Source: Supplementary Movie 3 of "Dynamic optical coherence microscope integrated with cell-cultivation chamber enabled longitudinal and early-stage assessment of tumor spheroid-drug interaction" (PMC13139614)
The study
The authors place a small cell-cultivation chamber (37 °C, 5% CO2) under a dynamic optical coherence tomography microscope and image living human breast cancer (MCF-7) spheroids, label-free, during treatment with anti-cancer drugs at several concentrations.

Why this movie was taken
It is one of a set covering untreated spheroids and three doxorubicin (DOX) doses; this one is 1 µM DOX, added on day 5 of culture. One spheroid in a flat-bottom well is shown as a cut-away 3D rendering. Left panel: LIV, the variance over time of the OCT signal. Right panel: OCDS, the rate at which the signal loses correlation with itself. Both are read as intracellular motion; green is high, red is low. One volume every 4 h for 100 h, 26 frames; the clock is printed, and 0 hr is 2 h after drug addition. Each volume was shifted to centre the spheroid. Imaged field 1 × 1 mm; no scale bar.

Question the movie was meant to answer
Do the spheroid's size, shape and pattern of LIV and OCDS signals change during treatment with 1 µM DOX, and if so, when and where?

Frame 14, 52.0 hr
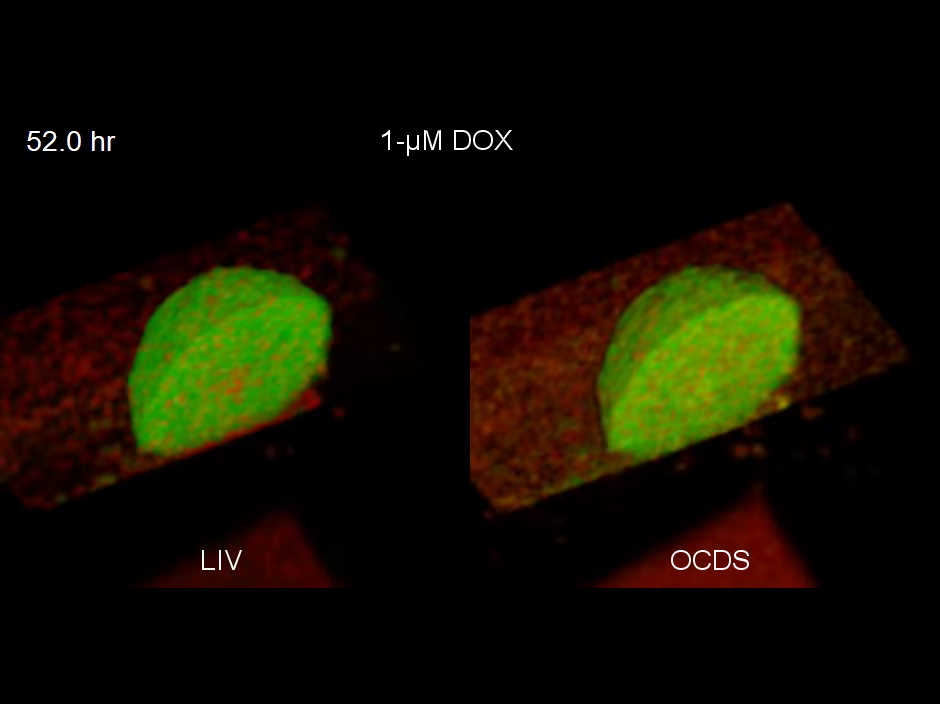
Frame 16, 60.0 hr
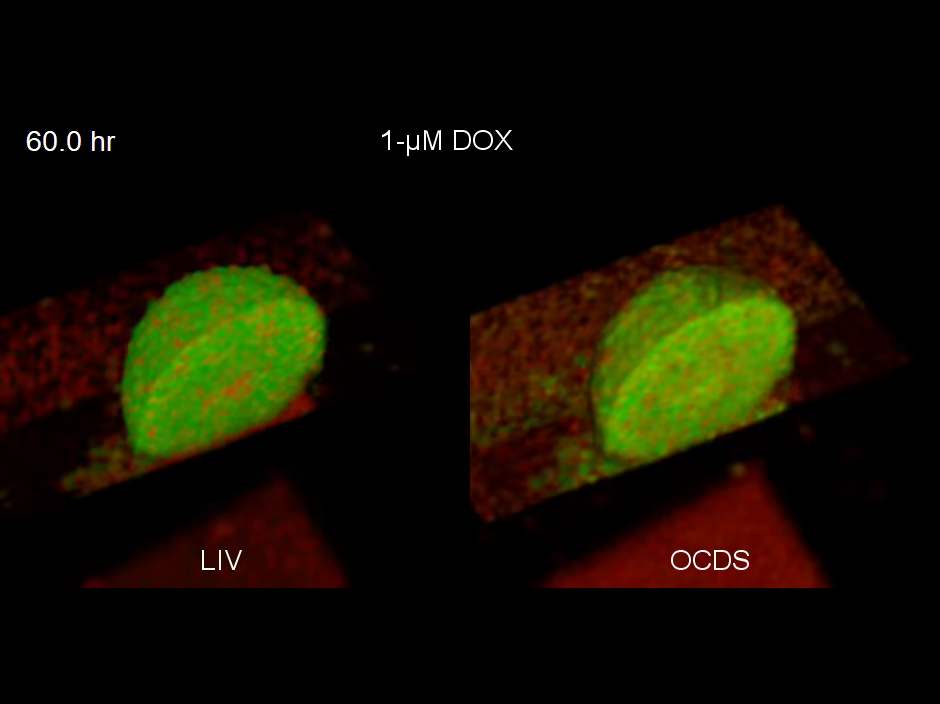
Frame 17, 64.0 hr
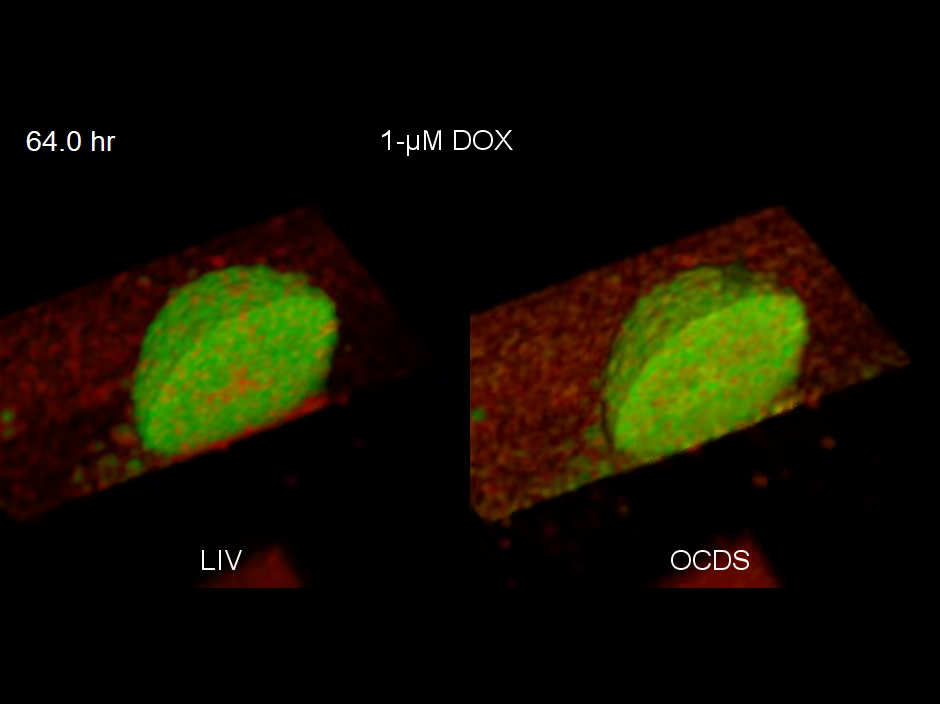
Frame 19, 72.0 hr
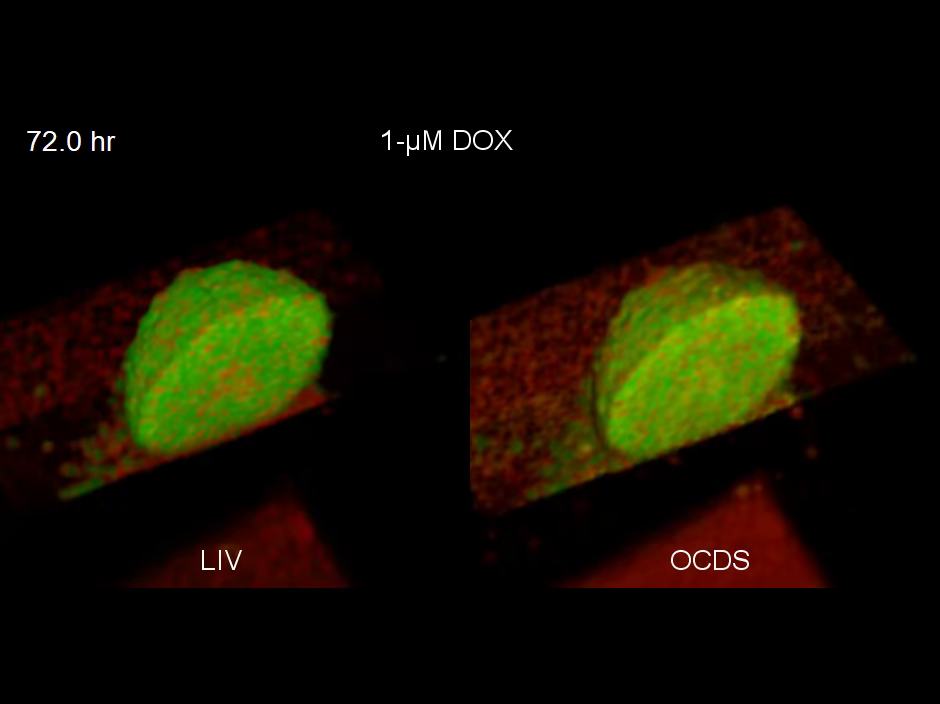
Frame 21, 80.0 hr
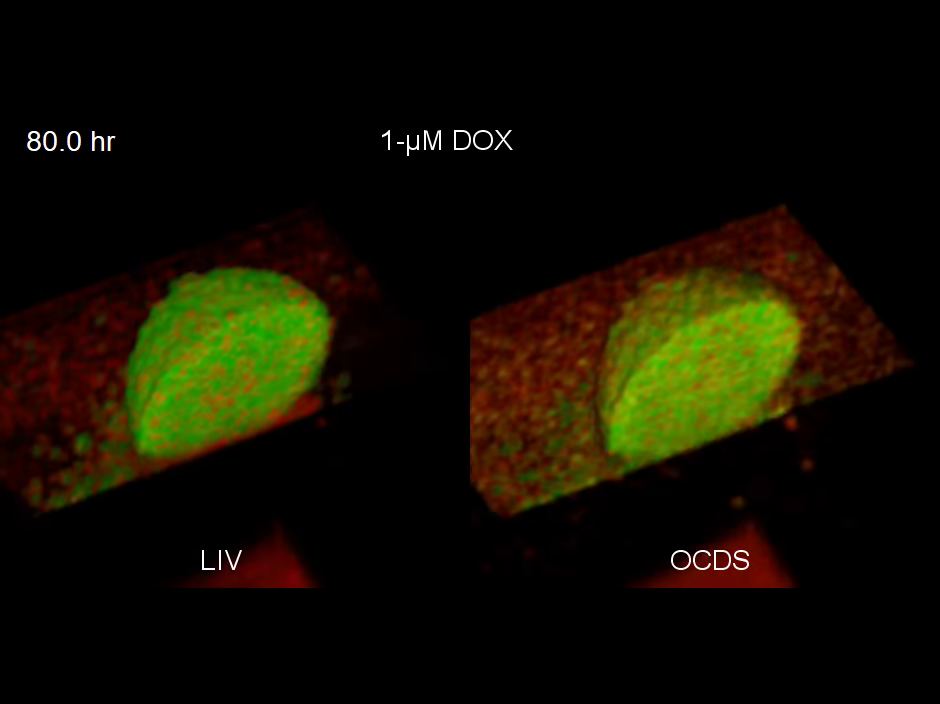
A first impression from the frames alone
The outer cells slow in OCDS as a spreading shell while the interior stays fast. Seen: slow OCDS patches appear on the formerly uniform surface at about 52 h. By eye they cover over a quarter of it by 72 h, about half by 80 h and about three quarters by 100 h. The cut rim slows as well, while the cut face stays mostly fast. The earlier comparison found no such change in the untreated or 0.1 µM spheroids. Known: slow OCDS at the periphery of MCF-7 spheroids in 1 µM doxorubicin has been matched to dead-cell staining (PMC10858208), so a slow rim is not new in itself. What is less expected is the delay of about two days, the patch-by-patch spread and the pause at 84-88 h. Inference: exposed, more proliferative outer cells may lose organelle transport one by one after DNA damage. Uneven drug supply, senescent flattening or a debris coat could also do it.

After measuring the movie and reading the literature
Drug-treated tumour ball's surface slows before its inside
In one breast-cancer spheroid given 1 µM doxorubicin, the outermost layer loses its fast motion signal from about two days onward while the interior stays fast, a pattern the authors already mark with arrows and an earlier paper from the group matched to dead-cell staining.

What is missing comes first: no death stain, raw OCT intensity or matched-signal depth profile exists for this spheroid, so the cause of the slow surface is untested here.

The observation itself holds in the one 1 µM doxorubicin movie. The surface is smooth and fast in OCDS until about 44 h, then becomes mottled and rough. The share of slow dome pixels rises from at most 0.11 up to 44 h to 0.24 at 52 h, 0.79 at 72 h and 0.95 at 100 h, while the interior stays at 0.57-0.59 until 88 h and 0.56 at the end. LIV at the surface falls too. The pause at 84-88 h is part of a plateau near the ceiling of the measure.

Untreated and 0.1 µM spheroids drift slightly slower and their slow fraction is noisy, up to about 0.5, but 0 of 2 pass a sustained-drop rule, and with a stricter cut-off the inner-dome patch stays at or below 0.12 against 0.68-0.78 at 1 µM.

The rendering mixes colours, and a rough surface mixes with still medium within one resolution element. An inner-dome patch shows the same course, and the paper's en face slices show thin slow edge spots at 80 and 100 h, though not obviously at 60 h. A partial-volume contribution stays open.

The best reading is injury or death of the outermost cells. The support is indirect: PMC10858208 found peripheral low OCDS in 1 µM doxorubicin MCF-7 spheroids together with propidium-iodide-positive cells on days 3 and 6. The source authors call for Annexin V. Loss of organelle transport cell by cell, uneven drug supply and senescence are untested.

The finding is in the source paper. Its text reports low LIV and OCDS regions at the periphery at 1 µM, Fig. 3 arrows them in this spheroid at 60, 80 and 100 h, and mean OCDS turns down near 64 h. A second 1 µM spheroid in Fig. S5 is milder. Only the 4-h timing is added.

A side point is weak. In the Study-1 10 µM movie the surface drops at 28 h and the interior at 52 h. But the drop is small, early en face slices show no clear slow edge, surface LIV stays high, and the Study-2 movie looks core-first. It counts for 1 of 3 spheroids measured, with one compatible by stills.

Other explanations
1. Partial-volume or low-signal effect at a rough, loose surface mixing with still medium: about 20% as main cause, likely a contributor. For: roughening comes with the colour change and rendering contrast varies between frames. Against: dome brightness falls only from about 110 to 90, and the untreated dome also ends near 91; an inner-dome patch follows the same course. Cannot be excluded without raw OCT.
2. Red floor showing through the dome: about 3%. Against: the dome did not redden when the background was redder, and en face slices show edge spots.
3. Debris or shed dead cells on the surface: about 8%, overlapping with the best explanation. For: loose material gathers beside the spheroid.
4. Senescent or flattened living cells: about 4%; no marker either way.
5. Ageing in culture: not supported; 0 of 2 same-age untreated or 0.1 µM movies pass the onset rule, though both drift slightly slower.

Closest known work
PMC13139614 (source, opened, passages): the same peripheral low-OCDS regions in this spheroid, arrowed at 60, 80 and 100 h; not quantified separately.
PMC10858208 (opened), the nearest earlier paper: same cells, drug and dose; thin low-OCDS regions at the periphery at 1 µM on days 3 and 6, matching PI-positive cells. Differs: different spheroids at days 1, 3 and 6, so no continuous onset; at 10 µM, low OCDS surrounded by high OCDS.
Left as new: only the 4-h timing of onset and spread in one spheroid.
PMC10505213 (abstract only): OCT dynamics with paclitaxel and SN-38, not DOX.
PMC6572593 (abstract only): DOX reaches nearly the full depth of 300-400 µm ovarian spheroids, a caution against a simple penetration limit.

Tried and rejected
A check returned no output and left no saved masks; a check then failed on the missing file. Segmenting the spheroid from the LIV panel broke down in late 1 and 10 µM frames and in some control frames (outlines visibly wrong); its numbers were discarded. Replaced by cut-face brightness segmentation with a dome region scaled to it; some cut-face outlines there are loose (for example 1 µM at 72 h), and the dome polygon reaches slightly beyond the silhouette in some frames, which is why the inner-dome patch was added. The 84-88 h pause was not upheld. I read parts of the source paper alongside the first measurements rather than only after them, so I was not blind to its claim.

